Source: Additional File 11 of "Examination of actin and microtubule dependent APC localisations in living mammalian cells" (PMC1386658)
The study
The authors film GFP-tagged human APC in living COS-7 cells (a mammalian cell line), ask where in the cell it is found and how it behaves, and use drugs against microtubules or actin to test what each location depends on.

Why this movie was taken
It is a companion to the APC drug experiments, filmed to see what the actin drug does to actin itself in these cells. The cells express GFP-actin (green), not GFP-APC. Two cells in contact with each other are shown. They are treated with Cytochalasin D, an actin-depolymerising drug, at a low dose (1 µg/ml). The paper describes a cortical actin belt around the cell periphery at the start. Single panel, widefield fluorescence, 63x oil lens, 37 °C; 1 frame per min, 49 frames, so about 48 min if no frames were dropped. No clock is printed, and the exact frame of drug addition is not marked. The scale bar is probably 20 µm (taken from the matching figure). White arrowheads seen in some frames were added by the authors.

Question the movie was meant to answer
Does low-dose Cytochalasin D change the distribution of actin in these cells, and if so where, how and when?

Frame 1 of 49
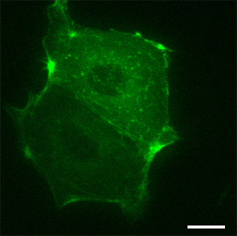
Two touching COS-7 cells hold their shape with a cortical actin belt, a thin layer of filaments under the membrane that myosin normally keeps under tension while subunits are added and lost. GFP-actin reports both pools: filaments stand out as lines and foci, while unassembled actin probably contributes much of the diffuse haze. The upper cell is brighter throughout, most likely because it expresses more GFP-actin, so each cell is best compared with itself over time.

The belt is present but uneven. It lines much of the free margins, and the lower cell's edges bow inward between anchored corners, as expected of a contractile cortex pulling between adhesions. Actin is densest where the two cells' outer edges meet, at both ends of their contact, and short spikes project from one of these sites. Fine parallel filaments run along the contact itself. The upper cell also carries small puncta and short curved threads around its dim nucleus, possibly endocytic or vesicle-associated actin; thick stress fibres are scarce.

Cytochalasin D caps the fast-growing barbed ends of filaments, blocking growth there. The test is whether a low dose dissolves, breaks or gathers this belt. The drug's timing is unmarked, so this is only presumably the untreated state.

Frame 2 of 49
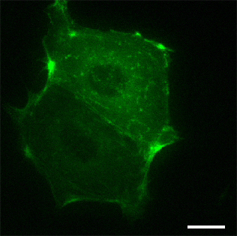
The cortical belt holds steady over this minute: the dense foci at both ends of the contact, the inward-bowed edges of the lower cell and the parallel filaments along the contact all keep their place and shape. The cortex is therefore still bearing its load between the same anchors, and no drug effect can be recognised yet.

The upper cell's interior is livelier. Several puncta stay put while others shift, fade or appear, and the curved threads near the brighter end of the contact now trace a loose loop. A minute is long enough for small actin assemblies to turn over or be carried on moving membranes, so this probably shows ordinary remodelling, though single frames cannot separate assembly from movement or focus.

The diffuse GFP-actin haze is slightly dimmer in both cells, but the cell-free background falls with it. The dip therefore looks like a change in illumination or detection, and says nothing about subunits moving into polymer.

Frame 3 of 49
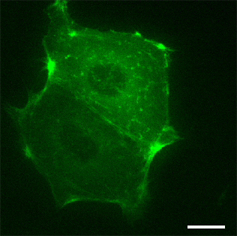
The cortical belt still shows no break, retraction or new clumping. The dense foci at the ends of the contact, the spikes at one of them and the inward curve of the lower cell's edges are unchanged, so tension and anchorage still balance. If the drug is already present, it has not yet visibly disturbed the belt.

Inside the upper cell, most of the brighter puncta and the loose loop near the contact persist in place, which suggests that many of these assemblies last at least a minute or are renewed on the same structure. Fainter threads change subtly: one beneath the upper cell's outer corner and the filaments along the contact look a little crisper, but a small focus shift could do this as well as added polymer.

The diffuse haze has brightened again in both cells, and the cell-free background has risen too. As with the preceding dip, this fits a fluctuation in illumination or detection better than a change in the actin pool.

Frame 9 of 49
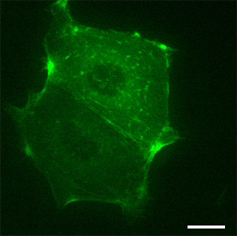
The cortical belt still carries its load in both cells after about six more minutes. The inward-bowed margins, the dense foci at each end of the contact and the filaments along it all persist, with no general breakage or clumping, so any Cytochalasin D present has not yet visibly dissolved the belt.

The clearest change is local. At the upper cell's corner, beside its narrow extension, an actin focus moves nearly 3 µm toward the free edge, mostly in the last three minutes. It becomes smaller and rounder, and a faint loose mesh appears on the side it is leaving. The adjoining margin of the extension straightens, while its opposite side draws in slightly. Myosin tension pulling on a weakening anchor could do this, but so could ordinary edge remodelling, so I would not yet call it a drug effect.

Inside that cell, one short curved thread straightens into a rod while the loop near the contact keeps its place. Persistence over several minutes makes the loop less like brief endocytic actin and more like a stable or continually renewed assembly.

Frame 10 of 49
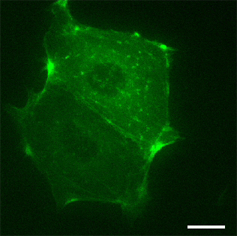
The cortical belt still holds. The dense foci at both ends of the contact, the bowed margins and the contact filaments keep their positions, so the tension-bearing actin shows no clear Cytochalasin D effect yet.

The finer actin is less stable. In the upper cell, the loop near the contact loses most of its outline within this minute, leaving a short streak and separate puncta. This weakens my suggestion that it was a stable assembly: filaments there may be disassembling faster than they are replaced, or the structure may have tilted out of focus. The fine spikes outside the dense focus at the other end of the contact also look fainter. Thin structures that depend on barbed-end growth would be expected to suffer early from capping, but one frame cannot separate that from normal turnover.

The focus at the upper cell's corner edges slightly farther toward the margin, continuing its slow local remodelling, while the nearby rod stays put.

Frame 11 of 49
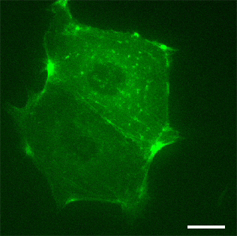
The belt is still continuous and under load, but the upper cell's corner beside the narrow extension is loosening. The actin behind the corner focus opens into a loose, holed mesh several micrometres across, while the focus itself stays near the free edge and the line of actin along the extension still reaches it. A network opening where tension is concentrated could be losing filaments or cross-links faster than they are replaced. One local case cannot yet be told from ordinary remodelling.

Elsewhere the dense foci at the ends of the contact, the lower cell's bowed margins and the filaments along the contact hold their places. In the upper cell, the loop near the contact has not reformed. Its remaining streak persists, with a faint thread running from it toward the nearby dense focus, and many neighbouring puncta stay where they were. The fine spikes at the other end of the contact have not clearly weakened further, so their earlier dimming gives little support for early capping.

The diffuse GFP-actin signal rises in both cells, but so does the cell-free background. That points to illumination or detection rather than filaments releasing subunits.

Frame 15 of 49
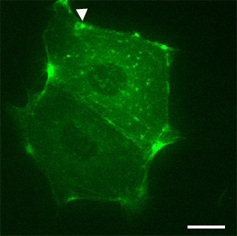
The upper cell's belt is now giving way locally at the corner beside the narrow extension, the first change I would seriously consider a Cytochalasin D effect. Over four minutes the actin focus there moves roughly 3 µm along the margin, away from the extension. The loose meshwork behind it gathers into a compact cluster with a small ring-like outline, the spot the authors mark. The belt segment on the extension's side fades next to the cluster, leaving a gap. Movement away from a weakened stretch suggests myosin is pulling filaments together where the network can no longer hold, since capping hinders repair, though spontaneous slippage of an anchor could look similar.

The corner's earlier "remodelling" may therefore have been the start of this failure. A second site begins to yield: the dense focus at the contact end nearer the extension, until now almost still, slides about 1.7 µm along the free edge toward the lower cell. The opposite contact end and the contact filaments hold, and the lower cell's bottom margin draws in by just under 1 µm. The dimmer haze comes with a darker background, so it does not show loss of actin.

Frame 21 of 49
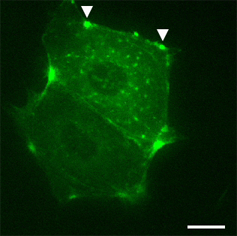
The belt is now gathering into separate foci, and the change is no longer confined to one corner, which makes a Cytochalasin D effect more likely. Beside the narrow extension, the ring-like cluster closes into a compact focus within two or three minutes, then keeps sliding along the margin, about 3 µm in all. A small actin bead trails behind it on a thin strand. The extension's own dense actin thins and shifts, leaving only fine lines at its edges. At the far corner of the same margin, the second marked focus tightens slightly and the belt beside it becomes beaded.

The contact end nearer the extension keeps sliding toward the lower cell, by another 2.5 µm. The lower cell joins in: its bottom margin draws in by roughly 1 µm, its side focus moves in about 1.6 µm, and its bottom belt fades between two remaining foci. Probably myosin is still contracting a network that capped filaments cannot rebuild, so actin collects into foci instead of simply dissolving.

The contact filaments persist and both cells largely keep their outlines, so the loss is partial. The inner puncta stay in place but hold more GFP-actin than before the belt failed, so actin is condensing there too.

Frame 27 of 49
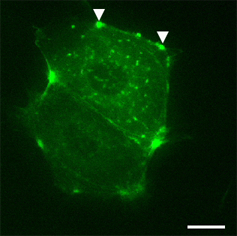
The upper cell's belt is now contracting along its own length. The compact focus nearer the narrow extension travels another 6 µm or so along the margin toward the second marked focus, speeding up from about 0.8 to nearly 2 µm per minute, while the second barely moves. The belt between them stays continuous and taut as it shortens, and a small bead on it is carried the same way. This fits myosin reeling in a segment that has lost its hold at one end and meets less and less resistance there.

Behind it the extension withdraws from where it left the field, leaving a ragged process along one side and a thin fibre running out from the sliding focus, probably a retraction fibre. The trailing actin bead is first dragged 2-3 µm after the focus. Its strand then disappears, at about 22 min, and the bead stops and eases back slightly, as if a tether under tension had given way.

The lower cell contracts too: its side and bottom foci move inward by about 5 and 3.5 µm. The ends of the contact shift only about 1-1.5 µm, so it still holds better than the free belt. Internal puncta are brighter and more rod-like. Their total GFP-actin rises as well, so actin is probably condensing there, beyond any change of focus.

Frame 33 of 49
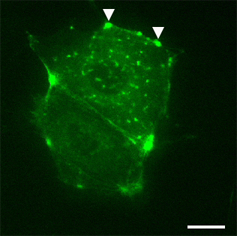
Contraction of the belt has spread to places that had been holding. The upper cell's marked segment now shortens from both ends: the first focus keeps sliding but slows, and the second, until now the firm end, starts moving toward it in the last three minutes or so. The gap between them falls from about 35 to 28 µm, while the bead between barely shifts. Probably the second anchor is yielding to myosin pull as capping prevents repair.

The contact now gives way too. The dense focus at its end farther from the extension moves inward by about 4 µm and absorbs the actin beside it, leaving a gap below the upper cell's side belt. The opposite end focus slides another 1.5 µm, so the distance between the two ends shortens from about 67 to 63 µm, and the contact filaments straighten between them. The lower cell's side and bottom foci also continue inward, and its footprint shrinks clearly, while the upper cell's hardly changes.

In the upper cell, a line of puncta now runs inward from the first focus, with dimmer, thinner-looking cytoplasm outside it. The inner actin network is probably drawing back on that side, while the isolated punctum stays behind. Elsewhere the inner puncta keep their places and go on gaining GFP-actin.

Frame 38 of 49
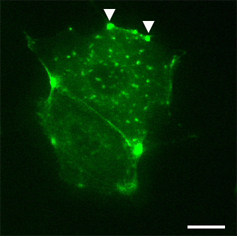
The second marked anchor has now let go, and the belt is pulled mainly from that side. Its focus slides about 6 µm, speeding up from roughly 1 to 1.5 µm per minute, while the first focus moves only about 1 µm, so the gap shortens from about 28 to 21 µm. The bead between them now moves too, about 2.7 µm toward the first focus, and both halves of the segment shorten, so contraction is probably distributed along the belt. The first focus, which did most of the earlier sliding, now resists or balances the pull.

The contact's weaker end yields at a similar pace, its focus moving about 6 µm inward. The contact filaments draw into one line, still joined to that focus, that begins to bow into the upper cell. The upper cell's side belt, now parted from the focus, shortens and ends in a small punctum. In the lower cell, the side focus and corner actin move in by 2-3 µm; the bottom focus nearly stops.

The two cells respond differently. The upper cell's belt contracts while its footprint and most inner puncta stay in place; the lower cell as a whole has lost over a third of its footprint since the belt was intact. Both are consistent with myosin still acting on capped, poorly repaired actin.

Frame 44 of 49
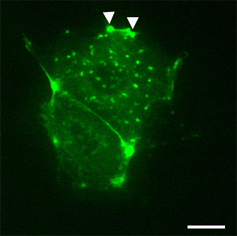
The upper cell's marked belt segment keeps contracting, from about 21 to 12 µm, almost entirely because the second focus slides about 9 µm, fastest in the first three or four minutes and slower, near 1 µm per minute, by the end. The first focus dips inward by only about 1.5 µm, so it still resists the pull. The bead is overtaken by the second focus at about 42 min and the two join into one mass. The half of the belt between them has thus collapsed completely, while the other half is shorter but still visible, so contraction is distributed but uneven.

The contact's weaker end moves in another 4-5 µm. The lower cell's adjacent corner now yields clearly, moving in about 6 µm as its meshwork compacts, and the cell's footprint keeps shrinking. Thin processes remain outside this retreating side, probably retraction fibres still stuck to the substrate.

The other contact end moves about 2 µm, and the single contact line between the converging ends shortens and bows further into the upper cell. The isolated punctum near the lost extension now drifts inward by about 2 µm, while most inner puncta stay put and brighten. Low-dose Cytochalasin D therefore probably lets myosin condense the weakened belt into foci, rather than dissolving it outright.

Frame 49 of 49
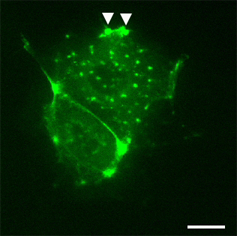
The belt finishes the movie collapsed into dense foci, still contracting but more slowly in the upper cell. The marked segment there shortens from about 12 to 9 µm and almost stops over the last minute. Actin piles up at both ends: the second focus already holds the merged bead, and small clusters beside the first focus now draw into it. Little belt is left to shorten, or the compacted actin now resists further pull. The isolated punctum near the lost extension keeps drifting inward, another 2.4 µm, so its hold is probably loosening.

The lower cell remains active: its corner compacts and moves in by 6-7 µm, faster than the joined end of the contact, at about 4 µm. Its footprint is now about half what it was with the belt intact, and its haze is brighter, probably because the cell is becoming thicker. Faint filaments near its bottom margin sharpen into a thin arc running to that corner, probably belt or cortex under tension.

Inner puncta mostly hold their places, as rounded foci with roughly three times the GFP-actin they held early in the movie. Over the movie, the belt breaks locally, then gathers over tens of minutes. That fits myosin acting on actin weakened by low-dose Cytochalasin D, though myosin is unlabelled and no untreated cell is shown.

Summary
The cortical actin belt normally carries tension between anchors while its filaments are continually renewed. Cytochalasin D caps barbed ends (PMC5299216), so a belt under load should lose its ability to repair itself. For roughly the first 10 min, both cells kept a continuous belt and inward-bowed margins; only one upper-cell focus, beside the narrow extension, crept along the margin and then loosened into a mesh. By 14 min the belt had broken beside it and actin had gathered into a cluster. By 20 min the belt was fading or beading elsewhere, including in the lower cell. From 20 to 32 min the first focus slid toward the second, fastest at about 26 min, as the extension behind it withdrew. The second began moving at about 30 min and did most of the travelling thereafter. The segment between them shortened from about 48 to 9 µm over the movie. Both ends of the contact slid toward each other, from 72 to 48 µm apart. The lower cell's footprint roughly halved, while the upper cell's changed little. In the upper cell, inner threads and puncta condensed in place into rounded foci holding about three times as much GFP-actin. By 48 min most belt actin sat in a few dense foci. Myosin pulling on poorly repaired actin is the likely mechanism, but myosin was not labelled.

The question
The movie answers the question partly. It clearly shows where and how actin redistributes: the belt breaks locally, shortens along the margin and gathers into foci in both cells, without dissolving outright, while inner foci gain actin. Frames 1 and 9 show the largely intact belt, frame 15 the first clear break, frame 33 sliding at several sites, and frame 49 the collapsed belt and bright inner foci. Timing is known only within the movie: clear change by 14 min, widespread by 20 min. A brief field-wide rise in background peaks at 11 min, just before the break; it could mark the drug being added, but nothing in the movie confirms this, and the corner focus was already moving. Attribution to Cytochalasin D is likely, given the spread across both cells and similar effects elsewhere: in chick fibroblasts, 30 min of the related Cytochalasin B disperses the cortex into actin patches (PMC4847871). No untreated or vehicle control is shown. Bright foci and fluctuating illumination prevent reliable measurement of total polymer.

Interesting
1. The belt's anchors fail in sequence, and the steadier end changes at about 30 min. Failure may therefore depend on local adhesion strength. The motion is clear; the cause is moderately likely. Co-imaging paxillin and myosin, with blebbistatin to block contraction, would test it.

2. The upper cell's inner puncta gain actin steadily from about the time the belt fails, while the diffuse haze stays level and the puncta stay put. Focus alone would sharpen them without adding signal. They may be small actomyosin clusters or adhesion-linked actin, mechanically separate from the belt: most Cytochalasin B patches in fibroblasts contain adhesion proteins, and electron microscopy cited there found filaments converging on myosin II cores (PMC4847871). The gain is fairly certain; identity is not. TIRF with paxillin, myosin or clathrin, plus photobleaching, would help.

3. The contact filaments become one line that shortens, is nearly straight at about 34 min and bows about 3 µm into the upper cell by 48 min. The lower cell may push as it rounds up, the upper may pull, or the line may slacken as its ends converge. The curvature is certain; its cause is a guess. Labelling the two cells and cadherin differently and laser-cutting the line could distinguish these. Straightening or recoil after the cut would show whether it bears tension.

